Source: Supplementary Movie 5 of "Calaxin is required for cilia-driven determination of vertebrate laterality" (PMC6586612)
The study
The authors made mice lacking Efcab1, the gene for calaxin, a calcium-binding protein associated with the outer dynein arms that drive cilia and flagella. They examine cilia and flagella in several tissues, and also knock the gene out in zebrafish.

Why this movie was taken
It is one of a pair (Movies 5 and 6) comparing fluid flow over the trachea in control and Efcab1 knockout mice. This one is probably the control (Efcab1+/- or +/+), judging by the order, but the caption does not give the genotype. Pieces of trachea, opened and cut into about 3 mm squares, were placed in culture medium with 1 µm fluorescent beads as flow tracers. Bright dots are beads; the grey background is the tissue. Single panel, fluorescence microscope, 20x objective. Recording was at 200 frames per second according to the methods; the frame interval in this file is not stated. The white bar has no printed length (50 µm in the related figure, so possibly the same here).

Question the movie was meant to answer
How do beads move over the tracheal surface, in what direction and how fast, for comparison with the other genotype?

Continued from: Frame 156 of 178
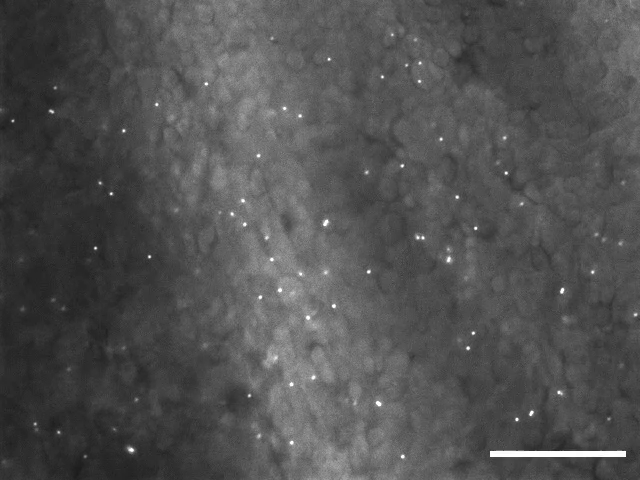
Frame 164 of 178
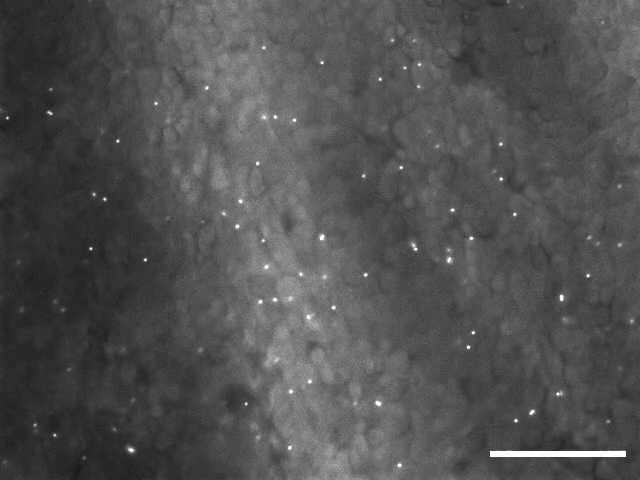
The ciliated sheet probably still drives medium downward and leftward in out-of-phase pulses. The central doublet, among the fastest sharp objects, covers only about 5 µm if the bar is 50 µm, less than half the previous maximum. The typical bead is no slower than before, with a median near 1.8 µm, so the low maximum reflects where beads now sit rather than weaker beating.

A bead some 50 µm to the doublet's right waits, jumps about 3 µm in two frames, stalls with a slight rightward slip, then jumps about 2 µm. The doublet hardly moves during the first jump and advances about 3 µm while that bead stalls and restarts. Another bead, some 13 µm below the stalling one, glides about 4 µm, so pulsing remains local.

Right of centre, a bead pair swings from side-by-side to nearly upright within four frames as one member blurs, so shear probably turns it in three dimensions. Above centre, one bead emerges into focus while another, farther right, fades; these opposite changes favour vertical currents over focus drift.

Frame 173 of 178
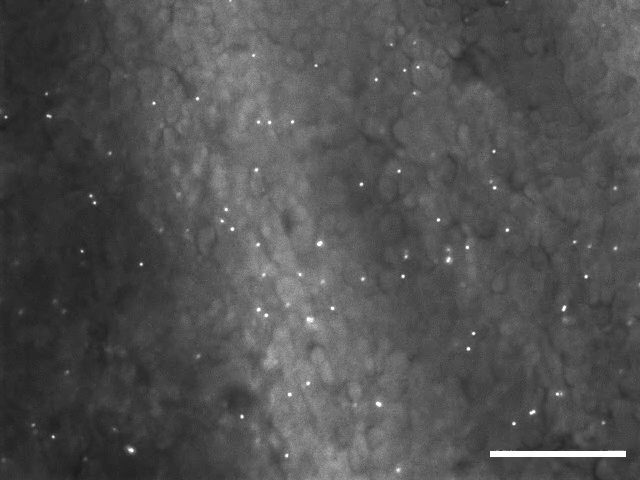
The ciliated sheet probably still drives medium downward and leftward in locally timed strokes. A close bead pair right of centre separates from about 2 to 7 µm if the bar is 50 µm. The sharp member surges nearly 4 µm in two frames, slows, halts, then surges 5 µm more. Its blurred companion stalls and restarts with it but covers less than half as far. Shared timing with unequal reach suggests one pulsatile current felt at two heights, and the separation rules out a rigid link.

About 20 µm away, another bead jumps over 2 µm, slips rightward nearly 2 µm, then jumps again while the pair is halted. Effective and recovery strokes out of phase with those driving the pair would explain this; an eddy could too. The sharp member's 11 µm total returns to earlier maxima, so the previous slower interval probably reflected bead positions, not weakening cilia. Near the right edge, a doublet tilts while moving about 4 µm downward and slightly rightward, so headings remain divergent.

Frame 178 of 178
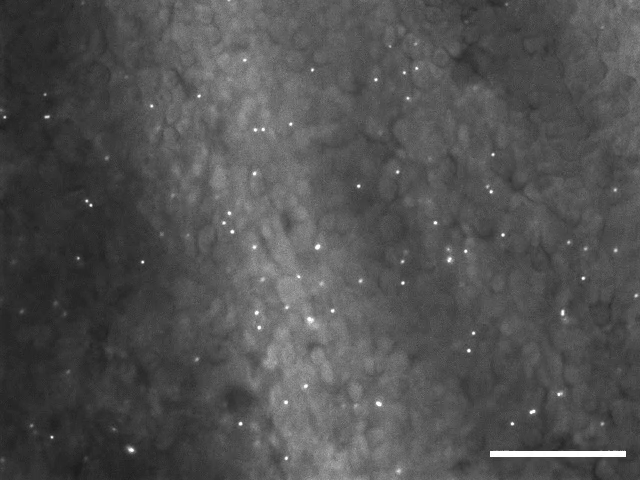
The ciliated sheet probably still drives medium downward and leftward in local strokes. Right of centre, the pair that had just separated now shows the back-and-forth expected near ciliary tips: the sharp member slips back about 1 µm over two frames if the bar is 50 µm, reverses, then moves about 3 µm downward, mostly in the last two frames. Its blurred companion almost waits, then advances about 1.5 µm as the sharp one surges. A bead about 24 µm away edges rightward for three frames, then jumps over 2 µm leftward with them, so one pulse or eddy may span two or three cell widths.

Left of centre, the fastest bead glides over 5 µm past a neighbour moving barely 1 µm, about 1 µm per frame as in earlier maxima.

Nothing suggests transport is failing by the end. Uneven but persistent transport fits working cilia and the presumed control, but without the other genotype, the frame interval or resolved beating, it establishes neither speed nor calaxin's contribution.

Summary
Multiciliated cells in the tracheal lining bend their cilia as dynein arms slide microtubule doublets. Their aligned effective strokes would normally push mucus toward the larynx; here they probably push medium carrying the beads. Cilia are unresolved, so beating is inferred. Times are frame numbers because the interval is unknown.

By frame 10, many beads were moving downward and leftward while the cell outlines and adhered beads stayed fixed, and this net transport persisted to frame 178 without decline. From the first interval some beads advanced in jumps and halts, and from frames 10–21 some slipped backward between jumps, as effective and recovery strokes near ciliary tips might move them, while others glided smoothly, probably above the tips. The pulses recurred every five to seven frames throughout the movie, although single beads such as the one right of centre (121–131) lost the rhythm by 140. Beads within about 10 µm tended to surge together; beyond about 40 µm their timing was unrelated. Residual dish flow or eddies could contribute, but steady flow would not pulse.

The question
The movie answers direction clearly in image terms, relative speed partly, and the genotype comparison only in part. Beads moved down and to the left, typically 35–40° left of straight down (clear by frame 10, sustained to 178), with local headings from straight left to slightly rightward of down (21, 105, 148). The larynx direction is unmarked. The typical bead, stuck ones included, moved about 1.8 µm in ten frames and the fastest usually 9–14 µm, if the bar is 50 µm (10, 32, 87, 105). Speed per second needs the frame interval. At 200 frames per second the pulses would come at about 35 per second, well above the 9.8 Hz beat measured elsewhere in wild-type mouse trachea (PMC8008965), so the file is probably thinned or the rhythm aliased. If the pulses are beats at that rate, the fastest beads moved roughly 55–80 µm/s, near the 47 µm/s bead flow in that study. In the companion Movie 6, beads move about 1.1 µm in ten frames, with fast ones about half as fast as here and fewer jumps. If both movies share bar and interval, this fits the present one being the control. Other work reports abnormal tracheal cilia in calaxin-mutant mice (PMC10139691), but one movie each and unstated genotypes cannot establish calaxin's contribution.

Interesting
1. Some beads slip back before jumping forward (frames 21, 32, 42, 51, 60, 96, 121–131, 156), and pulses recur every five to seven frames. They may sample recovery and effective strokes near ciliary tips. Confidence is high for the recurrence and moderate for the cause, since eddies could push beads back. Side-view imaging of labelled cilia and beads at a known frame rate would test it.

2. Shared timing fades within about 20–40 µm, a few cell widths. Close beads often jump together (10, 105), some are out of step (87), and matches across 100 µm or more (78, 156) are probably chance. This suggests coordination within small patches. Confidence is moderate, because a passing stroke also drags neighbouring fluid. Mapping beat phase alongside bead velocity would test it.

3. The central bead doublet crept about 16 µm over frames 1–140, then moved about 20 µm by frame 178, tumbling around frame 156. It may have left a sticky or weakly ciliated site, or changed height. Confidence is high for the acceleration, low for its cause. Three-dimensional tracking, followed by staining for cilia and mucins, could separate these.

